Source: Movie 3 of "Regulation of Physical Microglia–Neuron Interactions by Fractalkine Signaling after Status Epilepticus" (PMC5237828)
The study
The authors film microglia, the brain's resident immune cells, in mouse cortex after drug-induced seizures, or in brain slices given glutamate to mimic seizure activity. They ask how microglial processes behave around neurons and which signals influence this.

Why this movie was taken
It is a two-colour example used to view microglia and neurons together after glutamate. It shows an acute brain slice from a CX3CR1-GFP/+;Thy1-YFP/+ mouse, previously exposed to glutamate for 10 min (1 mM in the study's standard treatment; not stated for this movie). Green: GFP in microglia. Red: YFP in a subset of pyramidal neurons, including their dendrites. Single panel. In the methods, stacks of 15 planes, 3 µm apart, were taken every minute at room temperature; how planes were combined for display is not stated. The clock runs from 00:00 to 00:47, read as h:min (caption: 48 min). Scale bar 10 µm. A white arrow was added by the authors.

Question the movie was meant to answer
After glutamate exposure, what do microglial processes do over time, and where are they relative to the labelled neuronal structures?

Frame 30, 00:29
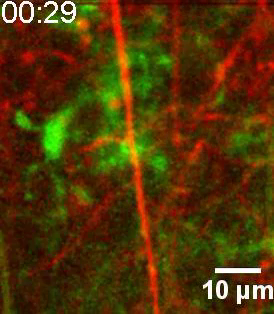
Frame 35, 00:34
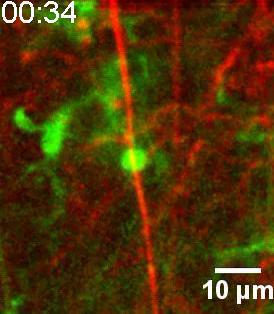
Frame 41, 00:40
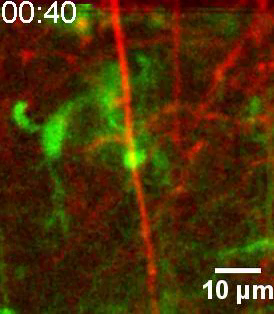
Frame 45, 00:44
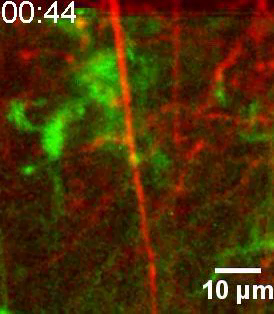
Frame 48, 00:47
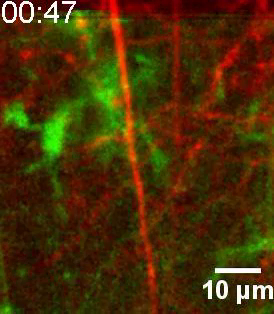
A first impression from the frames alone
The focus is nearly round and centred on the dendrite, as if processes form a cuff around it. Seen: at 00:34-00:38 the focus is a smooth, almost circular mass with the YFP trunk passing through its middle, unlike the irregular bulbs and patches elsewhere. Inference: tips may wrap the dendrite on all sides, isolating a short segment or shielding it from synaptic input, rather than simply touching one face. A swollen bulb lying above or below the trunk would project the same way, so wrapping is not shown.

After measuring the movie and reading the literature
Round microglial clump centred on a dendrite
In one filmed event after glutamate, microglial tips gathered for about ten minutes into a nearly round clump centred on a nerve-cell branch, but the flattened, overexposed picture cannot show whether they wrapped around it or sat above or below it.

The test that would decide wrapping, a side view of the original stacks, cannot be run on this movie. The one partial test available went against a hollow cuff.

What is seen is one event on one labelled dendrite. After glutamate, irregular microglial patches lie on both sides of the trunk around 00:28-00:31. They condense into one focus, which is nearly circular at 00:33-00:37, is largest at 00:38 and has almost faded by 00:44. In 5 of 5 frames, 34-38, it is 5.2-5.8 µm across with aspect ratio 1.05-1.11. In 11 of 11 frames, 33-43, its centre lies within 0.27 µm of the trunk axis at one threshold and 0.36 µm at half-maximum. Other bright microglial objects in the movie are rarely so round (1 of 106 measurements). Roundness is weaker at frames 33 and 39-41.

Two cautions apply. About a quarter of the focus is clipped, so its smooth interior says little. And none of the four other movies labels neurons, so centring cannot be checked again. In Movie 2 the arrowed focus was this round in only 1 of 20 frames, while a nearby bulb was in 4 of 10.

Whether the clump wraps the dendrite cannot be told. Planes were 3 µm apart and the projection is not stated. In a simple optical model a ball directly above and a full cuff have the same width and centring. A ball beside the dendrite is ruled out. A cuff should show a dim line along the axis; at peak this is hidden by clipping. In the shrinking focus, frames 43-45, the axis is brighter than its flanks (1.13-1.33), as for a ball above (1.05-1.41), not a hollow cuff (0.51-0.83). The last remnant also sits to one side. For wrapping speak the patches on both flanks and the centring, which random one-sided contact would give in about 7-15% of cases. I put coverage of more than half the circumference at about 30%. Contact, cause and shielding of synapses are untested.

The source paper already shows this event: Fig. 5d,e is the same field, before and after, described as convergence terminating on a dendrite, with foci of 2-8 µm. The nearest wrapping result I opened is Kato et al. 2016, where microglia wrap overstimulated axons but not a neighbouring dendrite. Only dendritic wrapping would be new, and it is not shown.

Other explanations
1. One-sided bulb directly above or below, touching the dendrite (about 0.5). For: in simulation, same width and zero offset as a cuff; axis brightness at frames 43-45 fits it. Against: needs alignment along the viewing axis; patches were on both flanks first. 2. Bulb in another plane without contact (about 0.1). For: planes 3 µm apart in the 45-µm stack, projection not stated. Against: stays centred while growing and shrinking. 3. Bulb beside the trunk: rejected at frames 33-43; simulated offset 3.5 µm, or 1.7-1.8 µm at 30 degrees off vertical, against at most 0.36 µm. 4. Saddle over one side and both flanks: axis/shoulder 0.80-1.11, overlapping both models. 5. Display artefact or bleed: clipping explains the flat interior, not the outline; red shows no halo. The cuff's axial dip (0.51-0.89) cannot be read at frames 34-38 because the plateau is clipped; clipped frames 32, 33 and 42 read 1.00-1.05. YFP leak into green could raise the axis slightly.

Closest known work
PMC5237828 (opened; source): the same event, as convergence terminating on a dendrite; wrapping not claimed. PMC4916329, Kato et al. 2016 (opened by keyword), nearest for wrapping: in cortical slices, microglial processes wrap swollen axons after excessive stimulation, and depolarization reverses. Same: focal accumulation around a neurite after hyperactivity. Different: axons; its Movie 2 legend says a neighbouring basal dendrite was not wrapped. Left as new: only dendritic wrapping, which is unproven here. PMC5015055 (opened by keyword): longer contacts with dendritic spines after LTP; no shaft wrapping in passages read. PMC5465457 (not opened, abstract only): reactive microglia wrap axon initial segments. Eyo et al. 2015, cited by the source for convergence on dendrites, was not found or read.

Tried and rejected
Axial dip as a cuff signature: unreadable at peak because of clipping; absent at frames 43-45, against the cuff. Dimming or narrowing of the trunk in red: width is narrower at this site but equally so at frame 29, before the focus (1.64 vs 2.09 µm), so no effect claimed. Lateral contact: rejected by offset. Chance alignment: weak, one chosen event. Automatic search at arrows in the other movies: failed, discarded. Movie 2 scale: 2.9 px/µm in a check, 3.1 in a check, so its diameters are uncertain by about 7%; aspect is unaffected. My first report said shrinkage began at frame 39 and that offset never exceeded 0.27 µm; size in fact peaks at 39, and half-maximum offset reaches 0.36 µm. No positive control for true wrapping exists here. Literature searches found no paper on dendrite shielding; they cover titles and abstracts only.

